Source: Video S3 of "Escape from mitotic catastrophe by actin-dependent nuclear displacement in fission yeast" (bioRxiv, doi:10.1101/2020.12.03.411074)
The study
The authors ask how the nucleus is positioned during mitosis in fission yeast (Schizosaccharomyces pombe), using mutants that arrest in mitosis, and test what the cytoskeleton does in it.

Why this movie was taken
It is part of the basic description of single live cells, filmed alongside wild type. The cell carries cut7-22, a temperature-sensitive mutation in the Kinesin-5 motor Cut7; loss of Cut7 function gives monopolar spindles and mitotic arrest. Cells were grown at 27°C, shifted to 36°C for 2 h, then imaged. Magenta shows two markers in one colour: mCherry-Atb2 (microtubules) and Cut11-mRFP (nuclear envelope, also at the mitotic spindle pole body). Green is LifeAct-GFP (F-actin, which in this yeast can form patches, cables and the contractile actomyosin ring). There is one panel, with the long axis of the cell horizontal. The printed clock runs from 0 to 44 min; the frame interval is not stated and there is no scale bar in the frames shown.

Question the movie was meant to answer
Where is the nucleus along the cell axis over time, does its shape change, and how does this relate to where the actin is?

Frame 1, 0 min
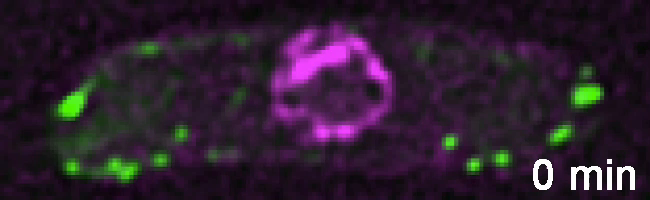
Fission yeast is a rod-shaped cell that divides at its middle, and it keeps its nuclear envelope throughout mitosis, so the spindle forms inside the nucleus. In interphase, cytoplasmic microtubules push against the cell tips and keep the nucleus centred. These arrays largely disassemble when the intranuclear spindle forms, leaving open what holds the nucleus in place during mitosis. Normally Cut7 slides antiparallel microtubules apart to separate the spindle poles. Without it, the microtubules stay gathered at unseparated poles and mitosis stalls, giving a long window in which to watch the nucleus alongside F-actin.

The cell already looks mitotic: Atb2 most likely accounts for the short, thick bar inside one side of the nucleus, and no long cytoplasmic microtubules are evident. The bar fits a collapsed or monopolar spindle, but because Cut11 shares its channel, the poles cannot be identified separately and a short bipolar spindle cannot be excluded from this frame. Cut11 outlines a closed, roughly round nucleus near mid-length, lying closer to one long side. LifeAct marks actin patches, probably endocytic, clustered toward both tips, with only faint possible cables. No actomyosin ring is visible around the nucleus, so ring assembly has probably not begun.

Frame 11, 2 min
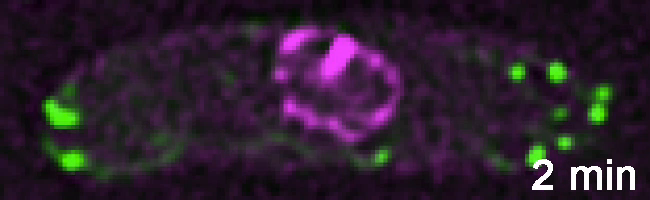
The spindle is behaving like a lever hinged at the nuclear envelope, which strengthens the monopolar reading. One end of the Atb2 bar stays at the envelope beside the nearer long side of the cell, while the other swings away from the envelope and by 2 min ends inside the nucleoplasm. The fixed end is probably where the unseparated spindle pole bodies sit, with microtubule plus ends at the free end. A bipolar spindle would be expected to have a pole in the envelope at both ends. The bar also looks shorter at 2 min, through microtubule shrinkage or tilting out of focus.

The nucleus stays near mid-length with at most a slight shift, though its outline becomes less round and more angular; whether spindle forces cause this is uncertain. LifeAct patches redistribute minute by minute around both tips, as expected for short-lived endocytic sites. Faint cables run along the cortex, one passing near the nucleus with a single patch, but no ring has formed.

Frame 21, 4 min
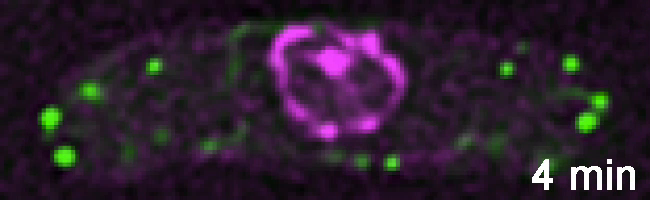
The spindle keeps pivoting and changing apparent length while the nucleus stays near mid-length. Atb2 forms a longer bar reaching inward from the envelope at 3 min, then a compact mass just inside the nucleus at 4 min, with only a faint extension deeper. Since it lengthens and then compacts within two minutes, the bar is probably tilting through the focal plane as well as, or instead of, growing and shrinking. Its envelope anchor is no longer clear at 4 min, so the monopolar reading stays likely but gains no new support.

The angular outline seen at 2 min was transient. The nucleus is rounder at 3 min, then notched at 4 min on the spindle side. Microtubule force on the envelope could cause this, though a changed optical section could too.

LifeAct patches turn over at both tips. By 4 min a faint cable lies beside the nucleus and two patches sit on the opposite cortex, but these do not form a ring.

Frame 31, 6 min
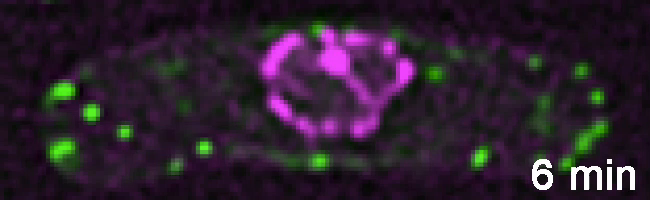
The spindle now looks more clearly like microtubules radiating from one focus, as expected when unseparated poles stay together without Cut7. The compact mass stays just inside the envelope while a tapering bundle extends from it, ending in the nucleoplasm at 5 min and reaching the opposite side by 6 min. The far end thins without a second pole-like spot, favouring a monopolar array over a bipolar spindle. Plus-end growth probably lengthens the bundle, though tilting into focus could contribute.

Where the bundle meets the envelope at 6 min, the nucleus is angular and slightly drawn in rather than bulging outward. Simple pushing by the microtubule tip therefore does not readily explain this shape; an attachment or a changed optical section might.

The nucleus holds its position near mid-length, and actin begins to gather at that level. LifeAct spots appear on both long sides beside the nucleus, faintly at 5 min and brighter by 6 min, facing each other across the cell, with a cable running into the one on the side farther from the nucleus. They could be the two cut edges of a contractile ring starting to assemble; two unrelated endocytic patches could look the same over so short a time. Patches at both tips keep turning over.

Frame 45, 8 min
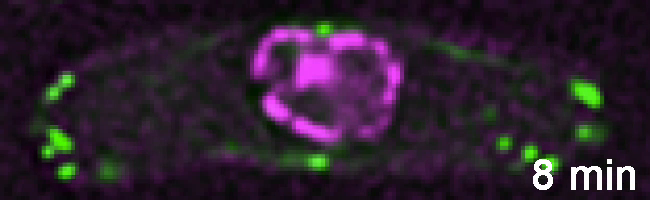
The clearest new behaviour is in the actin: the cell is probably assembling a contractile ring around its nucleus. The two LifeAct spots that faced each other across the cell at 6 min stay beside the nucleus at 7 and 8 min, one on each long side, while the tip patches rearrange. A ring cut by an optical section would give such a pair, and endocytic actin patches last only about 20 s in other work (PMC6977972), although repeated patches at the same sites remain possible. A faint cable meets one spot.

The microtubule bundle is no longer visible by 7 min. Atb2 becomes a single compact mass, deeper inside the nuclear outline by 8 min, so the array has shortened or turned end-on. No second pole appears. The nucleus rounds up at 7 min, then shows a small notch or Cut11 gap on one side at 8 min, yet stays near mid-length, between the two actin spots.

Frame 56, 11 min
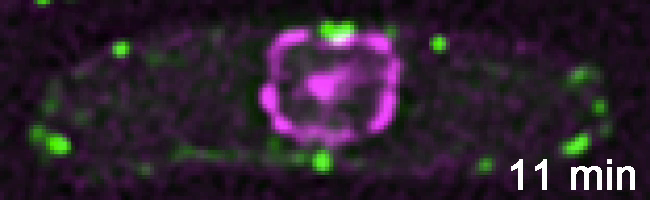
The ring interpretation strengthens: two LifeAct spots still face each other across the cell at 9, 10 and 11 min, at nearly the same place along its length, while patches elsewhere rearrange. Repeated endocytosis at exactly these paired sites now looks less likely than an actomyosin ring seen in cross-section. Cables run toward this zone, some curving from beside the nucleus into the cytoplasm at 9 and 10 min; in other work, cables can supply filaments to the ring.

The nucleus stays between the spots and becomes boxier, with a shallow dent under one spot at 10 min that is largely gone by 11 min. That spot overlaps Cut11 at 9 and 11 min, so ring and envelope lie very close, though contact is unproven. Crowding by the ring or cortex could flatten the envelope, as could spindle forces.

Atb2 remains one mass with a faint fan, now near the nuclear centre. The unseparated poles probably sit on the envelope above or below this optical section.

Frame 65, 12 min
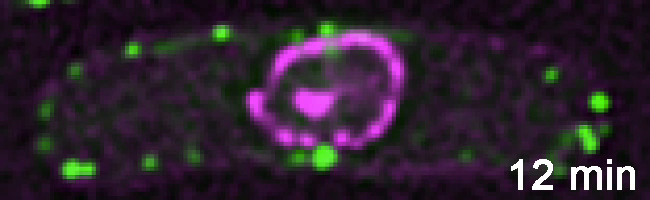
The nucleus deforms while staying in the ring zone: within one minute the boxy envelope becomes lopsided, with one corner drawn out toward a cell tip and the envelope above it sloping. This stretches the outline slightly along the cell axis with little net displacement. Spindle forces could do this, but so could rotation of the nucleus or squeezing beside the ring.

A Cut11 focus sits at the drawn-out corner, and a similar thickening was there at 11 min. It could be a pole, though Atb2 does not visibly link it to the compact microtubule mass, so a clump of envelope Cut11 fits too. The mass has moved off-centre toward that side, with its faint fan pointing away.

The paired LifeAct spots persist, supporting the ring. One has weakened, with fainter signal reaching the envelope; the other abuts the nucleus where Cut11 is interrupted. The close apposition suggests, but does not prove, contact. Tip patches turn over, and the cable that led to the second spot has faded.

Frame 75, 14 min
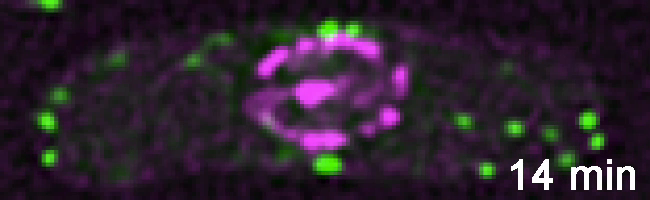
The nucleus stays in the ring zone while its envelope keeps changing shape. The corner drawn toward one cell tip at 12 min becomes, by 14 min, a faint, tapering Cut11 sheet, as if the envelope there slopes obliquely through the optical section. The compact Cut11 focus at that corner persists at 13 min but is gone at 14 min, which weakens the idea that it was a pole.

Elsewhere Cut11 breaks from a mostly continuous outline into separate segments. Cut11 is also a nuclear pore component, so uneven pore distribution or a wrinkled, tilted envelope could explain this; the gaps do not show rupture.

Atb2 remains one dense mass, slightly more elongated by 14 min with faint fibres extending away from the drawn-out side, consistent with monopolar microtubules.

Both paired LifeAct spots persist beside the envelope, one now a doublet, and they have not moved closer together: the probable ring is holding without constricting. Tip patches turn over, and cables near the nucleus change within a minute.

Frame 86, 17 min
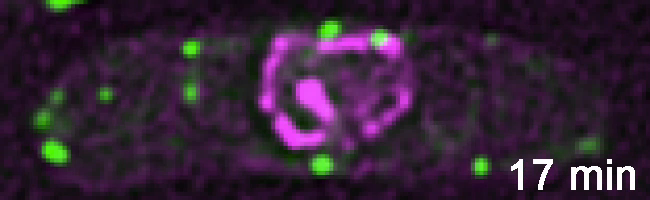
The monopolar array sends a tapering bundle back toward the envelope. By 15 min Atb2 extends from the dense mass almost to a Cut11 focus; at 16 min the bundle is shorter and ends inside the nucleus, and by 17 min it is stubbier and has swung toward the ring spot on the long side farther from the nucleus. The mass itself barely moves, so the bundle probably pivots and shrinks from a focused end. Because the bundle thins toward the Cut11 focus and then separates from it, brief envelope contact is likelier than a second pole.

The drawn-out envelope corner is gone by 15 min, so that distortion was reversible. By 17 min the nucleus is boxy again, with a Cut11 gap where the bundle points; microtubule force or a tilted envelope could explain this.

The nucleus stays between the paired LifeAct spots, whose separation is unchanged, so the probable ring is not constricting. At 16 min, cables from both sides of the cell approach one spot, further supporting a ring, but they fade by 17 min.

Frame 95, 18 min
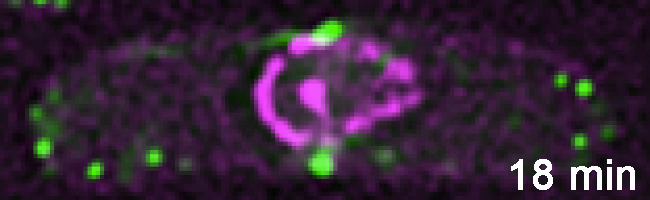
The nucleus stretches toward one cell tip while staying within the ring zone. In one minute its boxy outline becomes a teardrop: the Cut11 envelope is smoothly rounded on one side of the ring but tapers on the other, where it breaks into segments. The rounded end hardly moves, so this is deformation more than displacement. The Atb2 mass lies on the rounded side, its thin tail now pointing at a ring spot rather than into the taper, so direct microtubule pushing does not readily explain that tip. Squeezing near the ring or an oblique envelope section could.

Both LifeAct ring spots persist and look stronger, with unchanged separation. One now overlaps Cut11 and joins a cable along the cortex, so the ring is probably gaining or rearranging filaments without constricting. A faint haze between the spots, across the nucleus, could be out-of-focus ring, but faint microtubules may contribute. The extra actin spot on the envelope at 17 min has gone, as expected for a short-lived patch.

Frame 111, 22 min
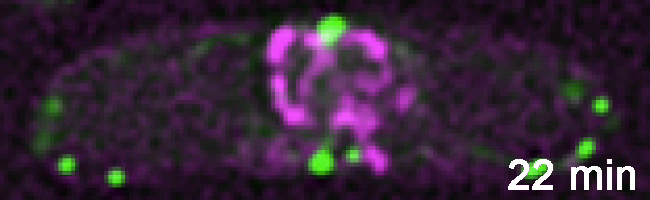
The monopolar array opens out, and something then projects from the nucleus beside the ring. At 19 and 20 min the dense Atb2 mass sends thin, diverging fibres inward, fitting microtubules splayed from one focus. By 21 min the mass has given way to faint strands, some reaching toward the ring spot on the nearer long side. The bundle may have come apart, or its focus may have left the optical section.

The teardrop tip was reversible: the envelope is a smooth oval at 19 min. At 20 min, however, a bright focus appears outside it next to the opposite ring spot, and by 22 min this is a short rod near the cortex. It could be a Cut11 envelope protrusion, possibly pushed by microtubules, or cytoplasmic microtubules near a pole; the shared channel cannot separate these. The envelope away from it becomes broken and faint.

The ring spots keep their spacing around the nucleus, so constriction has not begun. Actin gathered beside the nucleus at 20 and 21 min largely disperses.

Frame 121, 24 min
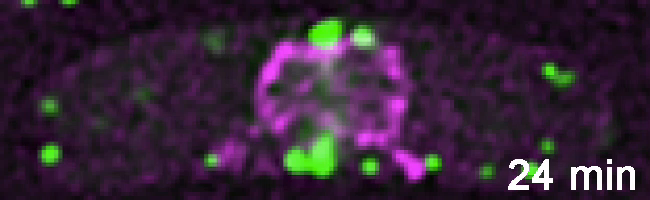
The cell may be starting to leave mitosis. At 23 min, thin strands cross within the nuclear outline, and one continues past the envelope toward the cortex, on the same long side as the rod but on the other side of the ring plane. Meanwhile the rod comes away from the nucleus and moves toward its own tip, by about 7% of the cell's length between 22 and 24 min. The dense Atb2 mass has not returned, so the monopolar array has probably come apart while microtubules grow out into the cytoplasm toward both tips. In wild type, a post-anaphase array grows from the division site at about this stage. Cut11-lined envelope tethers remain possible, but a rod that moves away from the envelope looks more like microtubules than a nuclear protrusion.

By 24 min the internal strands fade and the first arm shrinks to a faint patch. The broken envelope of 22 min becomes a rounder, more continuous outline, arguing against lasting rupture, and the nucleus remains centred on the ring. LifeAct strengthens at both ring spots by 24 min, with extra patches beside them and a haze across the nucleus. Actin is probably accumulating at the division site, but the ring's outer width shows no clear constriction.

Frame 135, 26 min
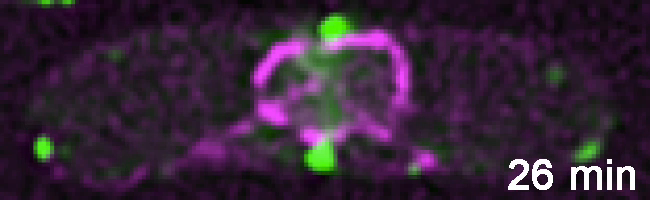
The nucleus folds into two unequal lobes near the ring plane, although the ring itself has not visibly narrowed. At 25 min, Cut11 outlines a smaller and a larger lobe, with a notch at one ring spot, a sloping envelope near the other, and a faint line between them. Local pressure from ring-associated actin could fold the envelope, but microtubules could also shape it, and the faint line could be envelope or Atb2. By 26 min the lobes are less distinct and Cut11 is interrupted beside the ring, so separation is not shown.

LifeAct patches beside the ring disperse or merge, leaving two compact spots with unchanged outer width. The faint actin band between them persists across the nucleus, as expected for ring signal above or below focus.

The arm that had faded at 24 min extends by 26 min as a thin strand from the envelope toward one tip, curving along the cortex. The rod across the ring keeps moving toward the other tip as it shrinks to a spot. Two structures that extend or travel in opposite directions, one already clear of the envelope, strengthen the case for cytoplasmic microtubule regrowth.

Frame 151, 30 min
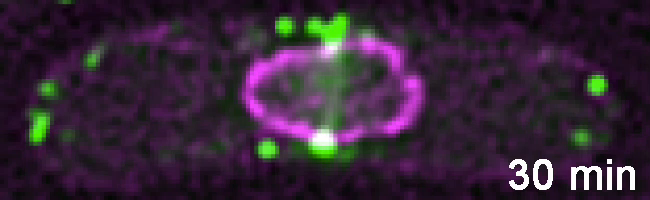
The ring probably begins to constrict, and the nucleus lengthens along the cell axis. The outer width of the LifeAct pair holds to 26 min, then falls by about a tenth by 30 min, as both cortical edges of the ring move inward. Over the same minutes the nucleus becomes about a tenth longer. The offset lobes, with notches or gaps beside the ring spots, persist at 27 and 28 min; by 29-30 min Cut11 forms a single lens-shaped outline extending both ways from the ring, so the lobing was reversible.

LifeAct overlaps Cut11 on both sides of this lens, and a thin actin line still joins the spots across the nucleus. The ring is therefore probably pressing on the envelope, and squeezing at the middle would lengthen the nucleus in both directions. No spindle is visible along its length to push it out; a faint Atb2 strand inside it fades.

The strand and the spot seen outside the nucleus at 26 min fade to traces by 28 min. Other faint strands then lie along the cortex, one between the nucleus and a tip at 27-30 min and one beyond the larger end at 29 min. Cytoplasmic microtubules thus probably persist as thin, changing bundles, although the cell edge itself may add to such weak lines.

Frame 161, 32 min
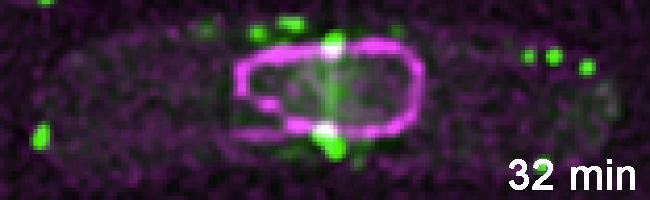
The ring keeps narrowing while the nucleus is moulded around it rather than notched. The points where LifeAct overlaps Cut11 draw about a tenth closer than at 30 min, and the outer edges of the ring follow, leaving the cortex on at least one side. At 31 min the Cut11 outline breaks up beside the ring and on one flank. By 32 min it is bullet-shaped and slightly longer: the sides are nearly flat through the ring plane, one end is rounded, and the other is narrowed by a sloping flank. A ring closing slowly around a deformable nucleus would flatten its sides before cutting a waist, so flat sides do not argue against constriction.

A faint strand appears outside the sloping flank at 31 min and by 32 min runs from the envelope near the ring toward one tip. It could be a cytoplasmic microtubule regrowing or the edge of a folded envelope; Atb2 and Cut11 cannot be told apart here. Either could accompany the slope.

The actin line across the nucleus persists and strengthens, while patches beside the ring turn over, prominent on one long side at 31 min and on the other at 32 min.

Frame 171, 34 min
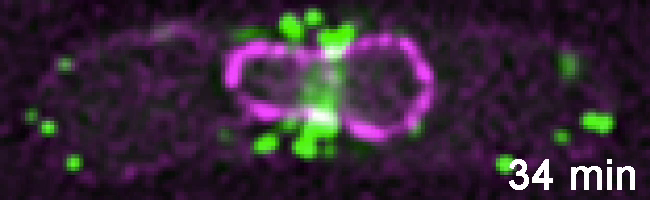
The constricting ring now cuts a waist into the nucleus. The points where LifeAct overlaps Cut11 move inward from both sides, slightly by 33 min and more clearly by 34 min, leaving them nearly a fifth closer than at 32 min. The flat-sided envelope becomes a waisted, two-lobed outline. The larger lobe rounds up, and the whole nucleus lengthens by about a tenth toward both tips, as expected if nuclear contents are displaced from a squeezed middle. No spindle is visible along the nucleus to drive this.

Actin across the waist thickens by 34 min, and patches crowd both cortical sides of the ring. In other fission yeast cells the rim of the division plane is the main site of endocytosis during cytokinesis (PMC4833314), so these patches fit a furrow and septum being built. Cut11 is faint or interrupted at the waist, but faint signal remains there, so nuclear separation is not shown; earlier lobing reversed.

The strand outside the smaller lobe lengthens faintly at 33 min, then disappears, favouring a transient cytoplasmic microtubule over an envelope fold.

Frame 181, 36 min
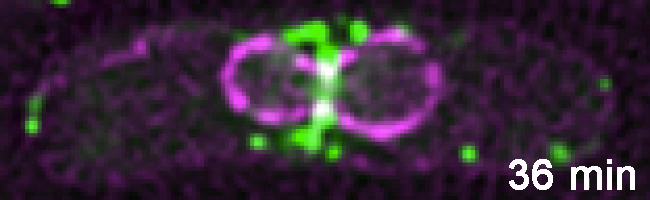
The ring is now clearly constricting and cutting into the nucleus. The points where LifeAct meets Cut11 move only slightly closer by 35 min, then sharply by 36 min, ending about a third nearer each other than at 34 min. The envelope follows them, folding inward at the waist, especially on the nearer long side, while both lobes round up. The lobe ends barely move apart and no spindle spans them, so pressure from the ring and probably the growing septum explains this better than spindle elongation. Cytokinesis is therefore advancing without normal chromosome segregation, as in other "cut" phenotypes.

LifeAct now stretches from the cortex inward to the ring on both sides, with patches alongside, fitting a deepening furrow. The waist remains open: actin and some Cut11 signal lie between the contact points, so separation is not shown. The smaller lobe becomes rounder and deeper, probably as its contents redistribute. A thin cortical strand on its side, probably a cytoplasmic microtubule, becomes more distinct by 36 min.

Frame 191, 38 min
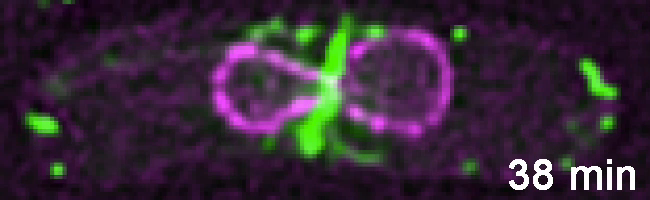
The ring has closed most of the remaining nuclear waist, so the nucleus is close to being cut in two. At 36 min LifeAct met Cut11 at two separated points; these draw closer by 37 min and merge into one narrow overlap by 38 min. The smaller lobe now funnels into the ring, its two envelope sides converging on it, while the larger lobe stays round. The outer ends of the lobes move slightly apart, as expected if contents are squeezed from the middle; still no spindle spans them. Cut11 is weak where the larger lobe faces the ring, so sealed, separate nuclei are not shown.

LifeAct now forms a nearly continuous, slightly tilted band across the division plane, fitting actin lining a deep furrow, while many neighbouring patches disperse.

The cortical strand on the smaller lobe's side is gone by 37 min, when another briefly extends from the larger lobe toward the opposite tip. These short lifetimes favour dynamic cytoplasmic microtubules. Neither persists to 38 min, so steady microtubule pulling is unlikely to drive the pinching.

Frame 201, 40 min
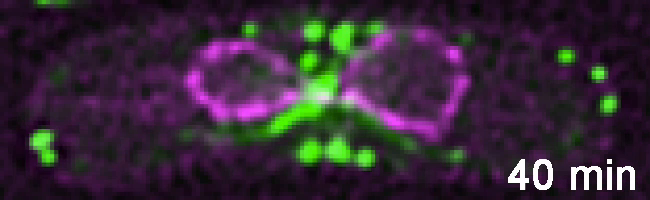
The ring has closed to a small knot, and the nucleus is drawn into a bow-tie around it. By 40 min both lobes taper into one narrow overlap of LifeAct and Cut11. Their outer ends move apart toward the tips in each minute, so the whole nucleus is nearly a fifth longer than at 38 min. The larger lobe, round until 39 min, becomes angular. Sealed lobes would be expected to round up, so these tapers suggest that the envelope is still joined or held at the ring; a very thin bridge cannot be resolved. No spindle or steady cytoplasmic microtubule is visible to pull the lobes outward, so squeezing by the ring and septum remains the likeliest cause.

The actin band disperses by 40 min into patches at both cortical edges of the division plane, probably endocytosis serving septum growth. LifeAct cables now run from the knot along one flank of each lobe, strongest beside the smaller one. They might help move the lobes, but could simply be ring-derived cables lying against them.

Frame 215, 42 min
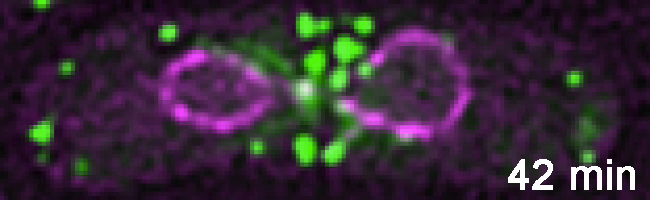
The ring is probably finishing closure and severing the nucleus into two unequal pieces. At 41 min LifeAct gathers in a dense knot and Cut11 still runs along its edge between the lobes; by 42 min the knot gives way to scattered patches across the division plane, and a Cut11-poor gap opens there. This fits ring disassembly with endocytic patches lining the new septum, though a thin bridge outside the optical section remains possible.

The smaller lobe shifts toward its tip with little change in length, so it is now moving away rather than just being stretched. The larger lobe's outer end barely moves, and it rounds up by 41 min, as expected when tension at the waist relaxes. A spot of overlapping LifeAct and Cut11-channel signal stays between them, perhaps envelope remnant; Cut11 remains weak on the larger lobe's ring-facing side, so resealing is unproven.

The strong flank cables seen at 40 min thin, then vanish by 42 min, while a fainter one lies along the smaller lobe's opposite flank. Steady pulling by one cable is therefore unlikely, and no spindle spans the lobes.

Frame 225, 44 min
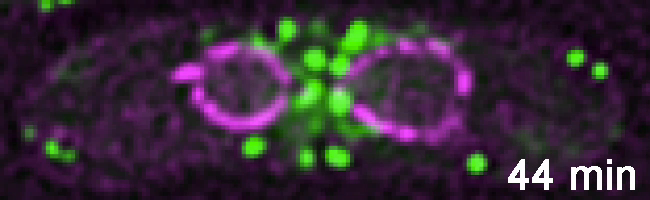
The nucleus now looks like two unequal, separate bodies, with the smaller one relaxing. Its taper is lost and Cut11 becomes a compact, nearly round outline by 44 min, almost closed facing the division plane, as expected once it is released and resealing. It also moves back toward the septum, so its departure at 42 min was not sustained.

The larger body keeps its outer end in place but still narrows toward the actin, where Cut11 remains weak; its resealing is unproven. The overlapping spot between the bodies is gone by 43 min, though a bridge outside this section cannot be excluded.

At 43 min a faint strand, probably a cytoplasmic microtubule, runs from the smaller body toward its tip. By 44 min a bright stub projects there: a pole with microtubules, or a Cut11 bleb. Microtubule pushing could explain the return, but so could elastic recoil.

LifeAct briefly lines the division plane beside the larger body, then breaks into patches, fitting endocytosis along a maturing septum.

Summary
Fission yeast keeps its nuclear envelope through mitosis, and Cut7 normally pushes the spindle poles apart inside it. Without full Cut7 function, this cell showed a pivoting, tapering Atb2 bundle (0–6 min), then one compact mass with fibres fanning from it (7–20 min), most likely a monopolar spindle. No elongating spindle appeared. From about 6 min, paired LifeAct spots faced each other beside the mid-cell nucleus, probably an actomyosin ring in cross-section; the myosin light chain Rlc1 gives the same pair in a companion cut7-22 cell. The envelope deformed reversibly: boxy at 11 min, teardrop-shaped at 18, two-lobed at 25–28. The Atb2 mass came apart from 21 min, and structures extending or moving toward both tips outside the nucleus suggest cytoplasmic microtubules returning, perhaps with mitotic exit. The ring kept its width until about 26 min, then slowly constricted, narrowing by about a tenth by 30 min. The nucleus lengthened, then was pinched into a waist (34 min) and a bow-tie (40 min). By 44 min two unequal bodies lay either side of actin patches that probably line a septum. Cytokinesis thus advanced without visible spindle elongation, a "cut" outcome like that reported for other monopolar spindles (PMC5442317).

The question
The movie answers the descriptive question clearly for this cell, but the causal one only partly. The nucleus stays within a few percent of the cell's length from its middle, between the ring spots (11, 22 min). Its shape changes reversibly, then it is pinched exactly where LifeAct meets Cut11 (34–40 min) and appears divided (42–44 min). Ring constriction therefore probably drives the late deformation. What holds the nucleus central earlier is unresolved: it was centred before a ring was evident, and in other work the nucleus helps place the ring by exporting Mid1 to the nearby cortex (PMC4425460), so their alignment need not mean that actin holds it. Companion movies argue against such a role: in one cut7-22 cell with a similar ring, the nucleus drifted off to one side, whereas in another treated with latrunculin A, it stayed near the middle without visible F-actin. Actin may therefore displace the nucleus rather than anchor it, but more cells are needed.

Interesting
First, the nucleus becomes two-lobed at 25–28 min, starting just before the ring measurably narrows, then recovers a single outline as constriction begins. The ring may already press on the envelope; confidence is low to moderate, since tilting could mimic it and the envelope also deforms in the latrunculin-treated cell. Volume imaging with a myosin marker, or laser-cutting the ring, would test this.

Second, the smaller body closes and rounds by 44 min while the larger stays tapered, with weak Cut11 facing the septum. Resealing may be unequal, or a bridge may persist. Confidence is low in one optical section. A nuclear-import reporter would reveal leakage, photobleaching would test continuity, and a histone marker would show where the chromosomes went.

Third, the Atb2 mass disperses around 21–24 min, a few minutes before constriction, as rods emerge from the nucleus, suggesting that the cell escapes arrest without a bipolar spindle. Similar rods leave the nucleus of the displaced companion cell shortly before its ring narrows. Confidence is moderate for dispersal and low for mitotic exit, because the focus may have left the section. Separately coloured tubulin and pole markers, with cyclin Cdc13 levels, would test it.

